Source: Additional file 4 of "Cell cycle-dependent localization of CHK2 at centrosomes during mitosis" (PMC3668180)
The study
The authors ask where the checkpoint kinase CHK2, known for its role in the DNA damage response, is located in human cells at different stages of the cell cycle. Because the specificity of CHK2 antibodies in immunofluorescence was in doubt, they made cell lines expressing tagged CHK2.

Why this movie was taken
It follows tagged CHK2 in living cells, to complement images of fixed cells. Human osteosarcoma U2OS cells stably carry a doxycycline-inducible GFP-CHK2 fusion, induced for 48 h. They were synchronized with a single 24 h thymidine block, released, and filmed as the population went through late G2 and mitosis. No DNA-damaging treatment is described for this movie. One panel, shown in grey: brightness reports GFP-CHK2; no separate DNA, centrosome or microtubule marker is described. Widefield microscope, 20x/0.8 objective. The caption gives one image every 2 min, the methods every 2.5 min; no clock or scale bar is visible in the two frames checked. A companion movie shows GFP alone as control.

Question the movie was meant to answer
Where in the cell is GFP-CHK2 as cells approach and go through division, and does its distribution change over time?

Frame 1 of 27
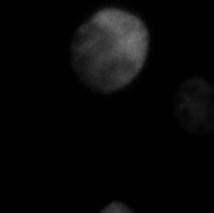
CHK2 is a serine/threonine kinase that ATM activates after DNA double-strand breaks; its activation drives dimerisation and autophosphorylation, and the active kinase then spreads through the nucleoplasm to reach targets such as p53 and CDC25 phosphatases. Other work has also proposed roles in unperturbed mitosis, at centrosomes or in spindle assembly, but those locations rest partly on antibodies of doubtful specificity. Here U2OS cells make GFP-CHK2 instead, so the fusion itself reports its location as thymidine-released cells approach division. At nuclear envelope breakdown, a soluble nuclear protein should flood the cell, whereas one bound to chromosomes or spindle poles should remain concentrated there.

At the start, the cells probably are still in interphase or just entering prophase, holding GFP-CHK2 inside intact nuclei: each signal fills a smooth, sharply bounded oval, with almost nothing detectable around it. In the largest, brightest one, the protein is broadly distributed but uneven, with darker areas and streaks that may be nucleoli, condensing chromatin or thinner nuclear regions. It is about half as long again as its neighbour, but its sharp, slightly indented edge fits a large G2 nucleus better than a rounded cell. The neighbour carries far less fusion, as expected from variable induction, and shows a few faint puncta whose identity cannot be assigned without a centrosome or damage marker.

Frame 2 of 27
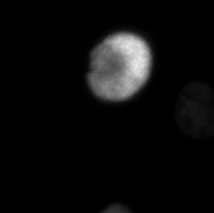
The brightest cell is probably in late G2 or prophase, with GFP-CHK2 still shut inside a nucleus that is becoming compact. The nuclear outline shrinks by about a sixth in each direction while its signal roughly doubles, yet nothing appears in the cytoplasm around its sharp edge, so the envelope still holds the protein. Synthesis could hardly double the pool in a couple of minutes, and the neighbour does not brighten to match. As a cell starts to round, its nucleus can become taller, stacking more protein along the widefield light path; but the summed nuclear signal also rises by about 60%, which a change of shape alone should not do, so a focus shift or non-linear display probably contributes.

The nucleus now has a small notch in its edge next to a dark, off-centre zone. That zone could be a nucleolus or a dent in the envelope; centrosomes and microtubules indent the prophase nucleus in other cells. No spindle-pole-like focus stands out.

The neighbour stays in interphase; its dark round patches are probably nucleoli, and its puncta stand out less.

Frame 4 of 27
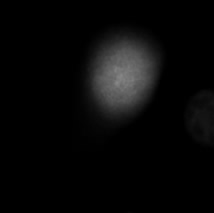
The brightest cell is losing its nuclear envelope, and GFP-CHK2 escapes in two steps. First the nucleus narrows further and keeps its sharp, notched edge, but a faint haze of fusion appears all around it for the first time, reaching furthest on the side where the cytoplasm later tapers. The barrier has therefore probably become leaky before the compartment collapses; in other vertebrate cells, an NLS reporter likewise leaks out in prophase while the lamina still looks intact (PMC8823707). Within the next interval (2 to 2.5 min) the sharp edge is gone, and the fusion fills a larger, soft-edged body and dims by about two-fifths. Dilution of existing protein into the cell volume fits; degradation alone would not widen the signal. The neighbour keeps its brightness and nucleolar pattern, so a general focus or illumination change is unlikely.

The nucleus's darker zone still reaches the notch before breakdown, as a nucleolus or an envelope indentation would.

Most GFP-CHK2 therefore appears mobile, with no chromosome-shaped retention. The slightly brighter centre could simply be thicker cytoplasm, and its faint patches cannot be assigned to spindle poles.

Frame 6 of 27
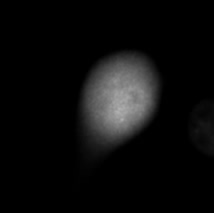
The cell is now filling out and then rounding up for mitosis, with GFP-CHK2 spread throughout its cytoplasm. In the first interval the fusion occupies a larger area, about a third more at moderate brightness, as it finishes mixing through the cell; in the second the body brightens again with a firmer edge. A faint cytoplasmic taper remains at one end, probably where the cell is still attached to the substrate. The neighbour barely changes in brightness, so thickening of the cell as adhesions loosen and the actomyosin cortex contracts is a likely cause of the brightening, though a focus shift may add to it. This supports nuclear envelope breakdown: the fusion now fills a whole cell.

A small bright punctum stands out in both later frames, ending off-centre towards the tapered end. It could be a spindle pole carrying a minor CHK2 pool, but no matching partner is clear, and an aggregate or vesicle would look the same. A weakly darker patch beside the centre may be chromosomes displacing soluble protein; no chromosome-shaped enrichment appears.

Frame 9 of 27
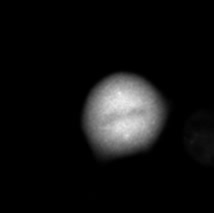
The cell has assembled its spindle and aligned its chromosomes into a metaphase plate, or nearly so. GFP-CHK2 is depleted first from two patches in line across the cell, then from one narrow band that persists over the next two frames. With no DNA marker the identity is inferred, but chromosomes pulled to the equator would displace a mostly soluble protein in this way. The timing, 10 to 12.5 min after the probable envelope breakdown, is plausible.

GFP-CHK2 now marks two puncta on opposite sides of the plate, at similar distances along its perpendicular axis. That strengthens the case for spindle poles over the aggregate or vesicle I allowed earlier, although the second punctum is clear only now, perhaps on reaching focus. The pools flanking the plate are also brighter than the cell periphery: weak spindle association is possible, but cell thickness or organelle exclusion from the spindle could do the same; the GFP-alone control matters here.

Rounding continues as the cytoplasmic taper retracts and the cell brightens.

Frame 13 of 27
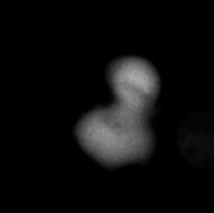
The cell has satisfied the spindle checkpoint, separated its sister chromatids and begun cytokinesis. The metaphase plate first swings by roughly 30 degrees over two intervals, and the GFP-CHK2 puncta turn with it; this joint rotation is the best evidence yet that they are spindle poles. Then, within one interval, the single depleted band becomes two as the cell elongates, so anaphase starts about 16 to 20 min after envelope breakdown. An interval later a furrow, presumably an actomyosin ring, has pinched the cell into two unequal-looking lobes joined by a broad neck.

Each chromatid set apparently still excludes GFP-CHK2, leaving a dark band in one lobe and a fainter one on the neck side of the other. The fusion is bright between the separating sets at first but not in the neck later, favouring cell thickness over stable midzone binding. Pole puncta are no longer distinguishable, through loss or defocus. The fusion dims while the neighbour changes little, probably because the dividing cell thins.

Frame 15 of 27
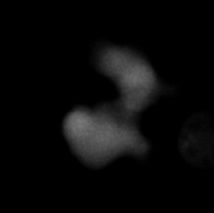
The daughters are completing furrow ingression and starting to elongate and spread. Within one interval the neck loses much of its GFP-CHK2 signal while both lobes stay brighter, so the contractile ring has probably squeezed most of the cytoplasm out of it. A dim connection still links the cells, so abscission cannot be claimed; in other cells it usually comes much later. No midbody-like focus of the fusion appears.

One daughter then bends into an elongated arc, the other grows an extension near the neck, and a faint process appears at the first cell's side. Both dim by the second interval as the neighbour's nucleolar pattern becomes clearer, so flattening, perhaps with a small focus shift, explains this better than rapid CHK2 loss.

The chromatid-shaped dark bands are no longer distinct. GFP-CHK2 could be entering reforming nuclei, but tilt or blur could also hide them. The brighter patches lack a clear nuclear boundary, and one sits at a daughter's edge like a bulge of thicker cytoplasm, so nuclear re-import is not yet shown.

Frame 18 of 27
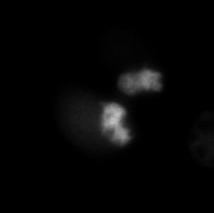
The daughters have rebuilt import-competent nuclei and are drawing GFP-CHK2 back out of the cytoplasm. One nucleus first stands out as a band, its partner following about one interval later. The cytoplasm clears in the same order: the first daughter's is already down by about half when its nucleus appears and is nearly empty two intervals later, whereas its sister's still holds roughly a quarter of its earlier signal. Uptake starts roughly 8 to 12 min after anaphase onset and is well advanced, but not finished, within the next 4 to 5 min. Opposite changes in the two compartments argue for relocation over synthesis or degradation, and the neighbour does not brighten. CHK2 carries nuclear localisation signals, so importin-driven transport through new pores is likely, perhaps with some nuclear retention.

The earlier bulge at one daughter's edge dims with the cytoplasm, confirming it was not a nucleus. The nuclei swell slightly but remain lobed and mottled, probably because decondensing chromosome masses still shape the new envelope. No centrosomal or midbody focus is visible. GFP alone should tell whether CHK2 drives this accumulation.

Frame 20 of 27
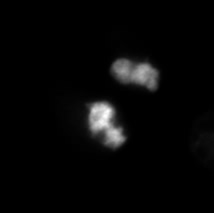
The daughter nuclei are still importing GFP-CHK2 and expanding. The lower daughter's nucleus brightens at each step, while the faint haze beside it, probably its remaining cytoplasmic pool, halves at each step and fades almost to background. The upper nucleus gains most of its signal in the second interval, when little cytoplasmic signal is left in its own daughter to supply it. The neighbour dims slightly, so stronger illumination is not the cause, though a focus shift towards the daughters may exaggerate the gain.

Both nuclei lengthen by about a fifth, as expected when chromatin decondenses and imported protein and membrane inflate the new envelope. They nevertheless stay lobed, and the upper one's constriction and end knob become clearer. Uneven enclosure of the chromosome mass could explain this, but a segregation error cannot be excluded. A dimmer patch within the lower nucleus may be an early nucleolus.

The nuclei also move about a fifth farther apart, probably as the daughters spread and pull away from each other. No centrosomal or midbody GFP-CHK2 focus is apparent.

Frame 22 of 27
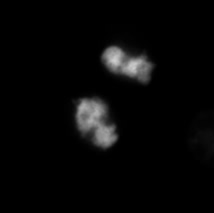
The lower daughter's nucleus has probably passed its main phase of GFP-CHK2 import and is now mostly expanding and flattening as the cell respreads. Its brightest parts dim by about a quarter, in two similar steps, while its larger lobe widens by roughly a tenth. Its summed signal falls by only about 7% and no cytoplasmic signal appears, so a thinner nucleus with a shorter light path fits better than export. The upper nucleus instead brightens modestly, so bleaching or weaker illumination cannot explain both. It may still be importing, or the two daughters may be shifting differently relative to focus.

The dimmer patch in the lower nucleus is clearer and persists, strengthening the case for a reforming nucleolus that excludes the fusion. Both nuclei remain lobed, and the upper one's waist deepens; uneven envelope enclosure or cytoskeletal force could do this.

The nuclei separate by a further tenth or so while both also shift to the same side, consistent with daughter-cell spreading. GFP-CHK2 still shows no distinct centrosomal or midbody focus.

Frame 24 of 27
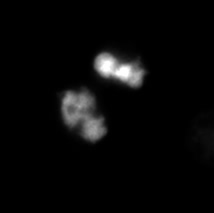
The two daughter nuclei are now behaving differently. The lower one keeps flattening: it widens and dims slightly while its summed signal stays level. In the upper nucleus, GFP-CHK2 brightens at each step until the cores of two lobes saturate, and its summed signal rises by about a third although its outline does not shrink. Compaction of a fixed pool would not by itself raise the total, no visible cytoplasmic pool remains to supply it, and synthesis would be too slow. A change of the nucleus's height or tilt relative to focus, exaggerated by the display, is therefore the more likely cause, while late import from a pool too dim to see cannot be excluded. The lower nucleus's dark patch sharpens, which supports a nucleolus that excludes the fusion.

The nuclei also move about a tenth closer, mostly in the second interval, so the earlier separation was not steady spreading. Probably the daughters are moving, perhaps with the upper cell partly retracting. GFP-CHK2 remains nuclear in both, with no persistent centrosomal or midbody focus.

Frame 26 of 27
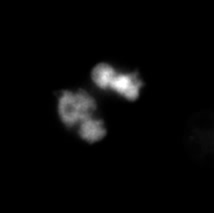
The upper daughter's nucleus is moving back toward its sister, while GFP-CHK2 stays nuclear in both. The gap between nuclear centres shrinks by roughly 15 to 20% over both intervals, almost entirely through movement of the upper nucleus. Forces from rearranging microtubules, or movement of the daughter itself, could explain this, but the cytoskeleton is not visible.

The rounded lobe of the upper nucleus loses its saturated core without any cytoplasmic gain, while the next lobe stays bright. This partial reversal of the earlier brightening, at nearly constant outline, supports a change in thickness, tilt or focus over import; export or degradation is not indicated.

The lower nucleus dims slightly and enlarges by only a few percent, so its flattening and expansion have slowed. Its probable nucleolus persists, though less sharply. Both nuclei remain lobed, and no centrosomal or midbody focus has returned, so the mitotic puncta look transient or too faint to detect now.

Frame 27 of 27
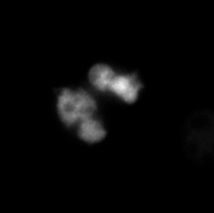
The upper daughter's nucleus is losing the rest of its temporary brightness, while both nuclei retain GFP-CHK2. Its rounded lobe dims by roughly a quarter, and the neighbouring lobe loses its saturated core, with almost no change in the nuclear outline. No cytoplasmic signal appears, so a change in height, tilt or focus, perhaps with the start of flattening, fits better than export, and the earlier brightening looks temporary. This nucleus also edges slightly closer to its sister. The lower nucleus dims only slightly: its probable nucleolus persists, and weaker dark patches may be further nucleoli forming.

Both nuclei are still lobed, so the cause remains unresolved, and abscission cannot be judged.

Overall, GFP-CHK2 behaves as a mostly mobile nuclear protein: released at envelope breakdown, excluded from mitotic chromosomes, and reimported after division. Only a small, transient pool marks probable spindle poles. In the companion cell, GFP alone is also depleted from the plate and brighter beside it, so those features are not specific to CHK2; but it shows no comparable pair of puncta and never concentrates in sharply bounded daughter nuclei beside an emptied cytoplasm, so these two features probably depend on CHK2.

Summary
CHK2 can reach its targets only where the nuclear envelope and transport machinery allow. Times assume frame 1 is zero and 2 to 2.5 min per frame. One U2OS cell first holds GFP-CHK2 inside its nucleus, which contracts and brightens. At frame 3 (4–5 min) a faint haze around the still sharp nucleus suggests that the envelope has begun to leak. By frame 4 (6–7.5 min) it has probably broken down, releasing the fusion into the cytoplasm, and the cell rounds up from frame 6 (10–12.5 min). By frame 9 (16–20 min) chromosomes, inferred from a band depleted of fusion, form a metaphase plate flanked by two puncta, probably spindle poles. Anaphase starts around frame 12 (22–27.5 min) and a furrow forms by frame 13. At frame 15 (28–35 min) the fusion still fills both daughters' cytoplasm. One new nucleus begins importing it around frame 16 (30–37.5 min), its sister about one interval later; the cytoplasm is nearly empty in the first by frame 18 (34–42.5 min) and in the second by frame 20 (38–47.5 min). The nuclei then expand, with temporary brightening in one, and keep the fusion to the end (52–65 min). The interphase neighbour keeps its fusion nuclear throughout.

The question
The movie answers it partly. At cell scale the answer is clear: GFP-CHK2 is nuclear before division (frames 1–3, with a slight leak at 3), spread through the cell from envelope breakdown to cytokinesis (4–15), and nuclear again after a transition (16–19). It shows no chromosome-shaped enrichment, and the probable plate is depleted of it (8–13). Spindle-pole localisation is only suggested: one punctum is visible at frame 6, and a pair flanks the plate by frame 9 and turns with it before anaphase. No centrosome marker confirms this, and no midbody focus appears. In the GFP-alone companion, GFP is likewise depleted from the plate and brighter beside it, so neither feature is specific to CHK2. GFP alone shows no comparable pair of puncta and ends evenly spread, without sharply filled daughter nuclei, so the puncta and the nuclear accumulation probably depend on CHK2. Each movie follows essentially one division; widefield blur, different brightness and focus could hide weak pools.

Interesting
1. The nucleus contracts by about a sixth in each direction while GFP-CHK2 roughly doubles in brightness, just before envelope breakdown. Rounding could thicken the nucleus, or mitotic entry could increase import; the summed signal also rises by about 60%, so shape change alone is not enough and focus or display may contribute. Confidence: moderate for the change, low for the cause. Test: confocal volumes with an inert nuclear marker, with and without import inhibition.

2. Both daughter nuclei form lobed and stay so through frame 27. Uneven envelope assembly, cytoskeletal force, or a segregation error, perhaps linked to thymidine stress or CHK2 overexpression, could explain this. Confidence: high for the shape, low for the cause. Test: image histone and lamin markers in uninduced, GFP-alone and unsynchronised cells.

3. One daughter's nucleus fills about one interval before its sister's, and its cytoplasm empties correspondingly earlier, which makes a focus difference alone less likely. Nuclear pores may become competent at different times, or the smaller-looking daughter may simply have less cytoplasm to clear. Confidence: moderate for the delay, low for the cause, from one pair. Test: image many pairs in three dimensions with an NLS reporter and a nucleoporin marker.

